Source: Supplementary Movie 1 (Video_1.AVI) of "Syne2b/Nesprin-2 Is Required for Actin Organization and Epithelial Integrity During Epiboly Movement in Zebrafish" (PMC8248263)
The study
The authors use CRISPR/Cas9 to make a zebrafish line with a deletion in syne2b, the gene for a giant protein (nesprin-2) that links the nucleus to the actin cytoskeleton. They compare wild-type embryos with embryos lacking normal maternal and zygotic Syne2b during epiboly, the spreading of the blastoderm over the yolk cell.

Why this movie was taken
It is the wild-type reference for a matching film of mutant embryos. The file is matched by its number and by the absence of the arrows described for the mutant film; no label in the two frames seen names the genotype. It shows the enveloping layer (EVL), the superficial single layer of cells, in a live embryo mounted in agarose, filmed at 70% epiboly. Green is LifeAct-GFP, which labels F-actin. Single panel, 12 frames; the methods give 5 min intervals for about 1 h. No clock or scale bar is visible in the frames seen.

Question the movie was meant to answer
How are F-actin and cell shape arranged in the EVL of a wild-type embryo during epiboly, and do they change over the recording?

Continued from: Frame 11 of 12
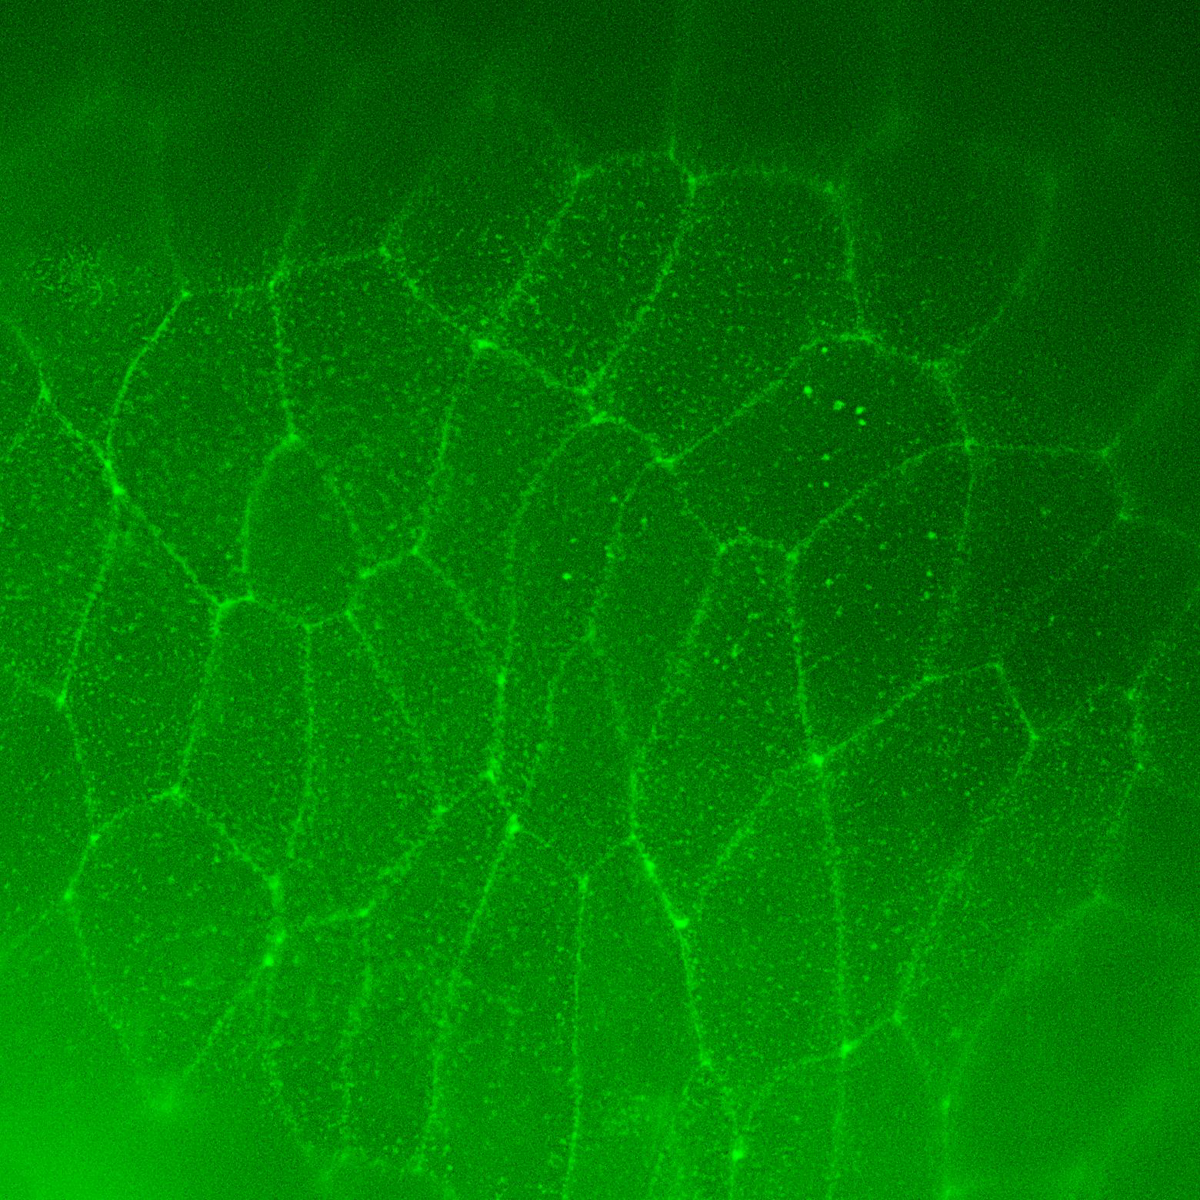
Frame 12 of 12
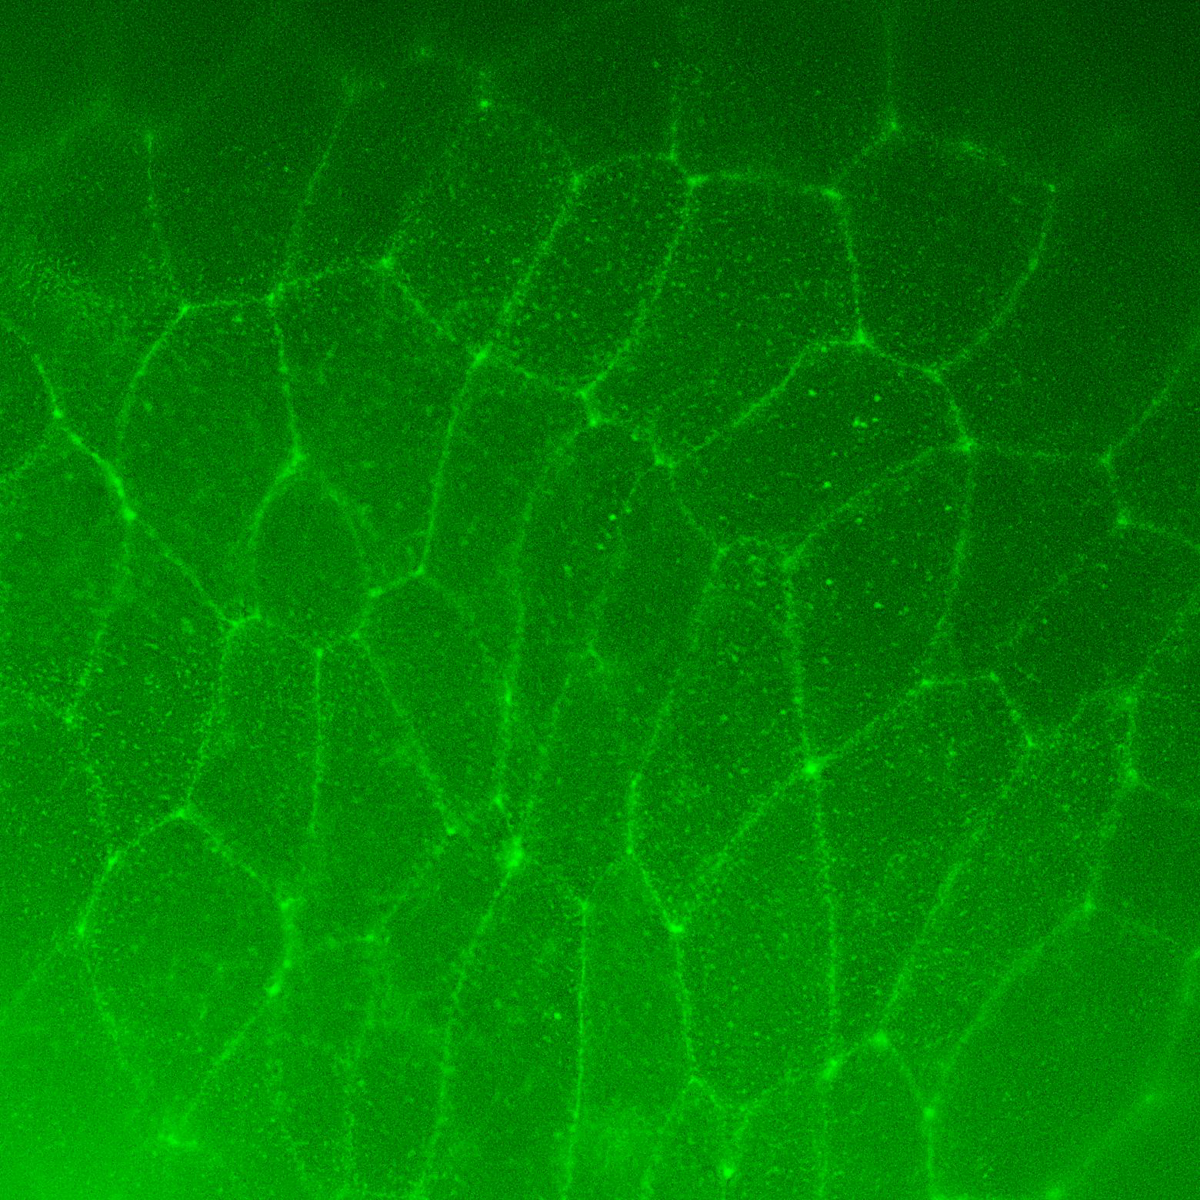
The EVL ends the recording still converging and extending as one continuous sheet. Lower vertices on both flanks move vegetally and toward each other, narrowing the sheet between them by roughly 2–4% in this interval, while the upper opposite flank hardly moves.

On the sliding flank, the outer oblique contact gains almost a fifth. The bright ends of the young contact's vertex complex also separate further, mainly because the vegetal end moves more, supporting stepwise resolution. Both axial contacts at the central file gain about a tenth. F-actin looks broader and brighter at a vertex where the central file meets this flank, perhaps reinforcing a loaded junction, but sharper focus higher in the sheet and blur lower down make intensity a weak guide.

The opposite flank's four-cell vertex remains unresolved two intervals after its ends fused, so its collapse did not guarantee prompt reopening. In this wild-type embryo, cortical F-actin outlines persist while cells elongate and remodel junctions. Nuclei are unlabelled, so the film does not show how nesprin-2 contributes.

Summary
The EVL covers the yolk by staying attached to the syncytial layer, which tows its margin vegetally, while junctions remodel so that the sheet narrows and lengthens without tearing. At 5 min intervals, the central marginal cell's syncytial contact narrowed progressively, by roughly 30–40% each time, from a short edge at 0 min (frame 1) to almost a point by 15 min (frame 4). One flanking neighbour, already just off the margin in frame 1, fell behind: the junction below its tip lengthened about threefold by 15–20 min. The margin left the field after about 25 min, so the central cell's own detachment was never seen.

Lower vertices moved farthest and converged: distances across the lower sheet fell by over a fifth in 55 min, while those along the central file rose by a third to a half, although slight embryo rotation added displacement. Beside this file, a transverse edge closed by 10 min and an F-actin-rich contact opened along the direction of pull from 15–25 min, nearly doubling between 35 and 55 min. Above the central marginal cell, a second transverse edge closed by 5 min and reopened axially from about 30 min. On the opposite flank, a transverse junction collapsed into a four-cell vertex by 45 min (frame 10) and stayed unresolved at 55 min. Actomyosin and vegetal tension are the likely drivers, but neither myosin nor force was measured.

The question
The movie largely answers it for one embryo. F-actin organisation is clear: thin, continuous cortical outlines, brighter vertices and short contacts, fine apical puncta, and by far the strongest signal in the marginal syncytial band (frames 1 and 4). Cell shape does change. Cells begin broad and mostly polygonal, and those in the lower central sheet become longer and narrower while exchanging junctions (compare frames 1, 7 and 12). The cortical pattern persists, without the dense F-actin plaques or the detaching cell marked in the matching mutant film.

Changes in F-actin amount remain uncertain because focus shifts, and the marginal band cannot be followed after about frame 6. The caption gives the genotype as wild type, but nuclei are unlabelled, and this film alone cannot show what Syne2b does.

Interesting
1. Exchanges share a direction but not a schedule. At three sites (beside the central file, above the central marginal cell, and on the sliding flank) a transverse contact shrank and an axial one grew. The first reopened within about one interval of closing, the second only after some 20–25 min, and the opposite flank's vertex was still closed after 10 min. Collapse and reopening may be controlled separately. Confidence is high for direction at the two central sites, moderate for the flank, where the contact rotated without fully closing, and moderate for timing, since very short junctions could be unresolved. Faster confocal imaging with membrane and myosin markers, plus laser cuts, would test this.

2. The contact beside the central file kept bright F-actin through the whole exchange: a transverse edge in frame 1, a spot in frame 3, an axial streak in frame 4, then separating bright ends. Actin may be retained where load is highest. Confidence is high for the exchange, low for loading. Vertex ablation would test it.

3. Cells may leave the margin one after another. One neighbour was already left behind as the central marginal cell narrowed to a tip beside it, both at an F-actin-rich peak of the margin. Confidence is high for the neighbour's retreat from the margin, low that it had only just left, because its departure precedes the film. Imaging the margin earlier and keeping it in view, with myosin labelled and locally inhibited, would test it.

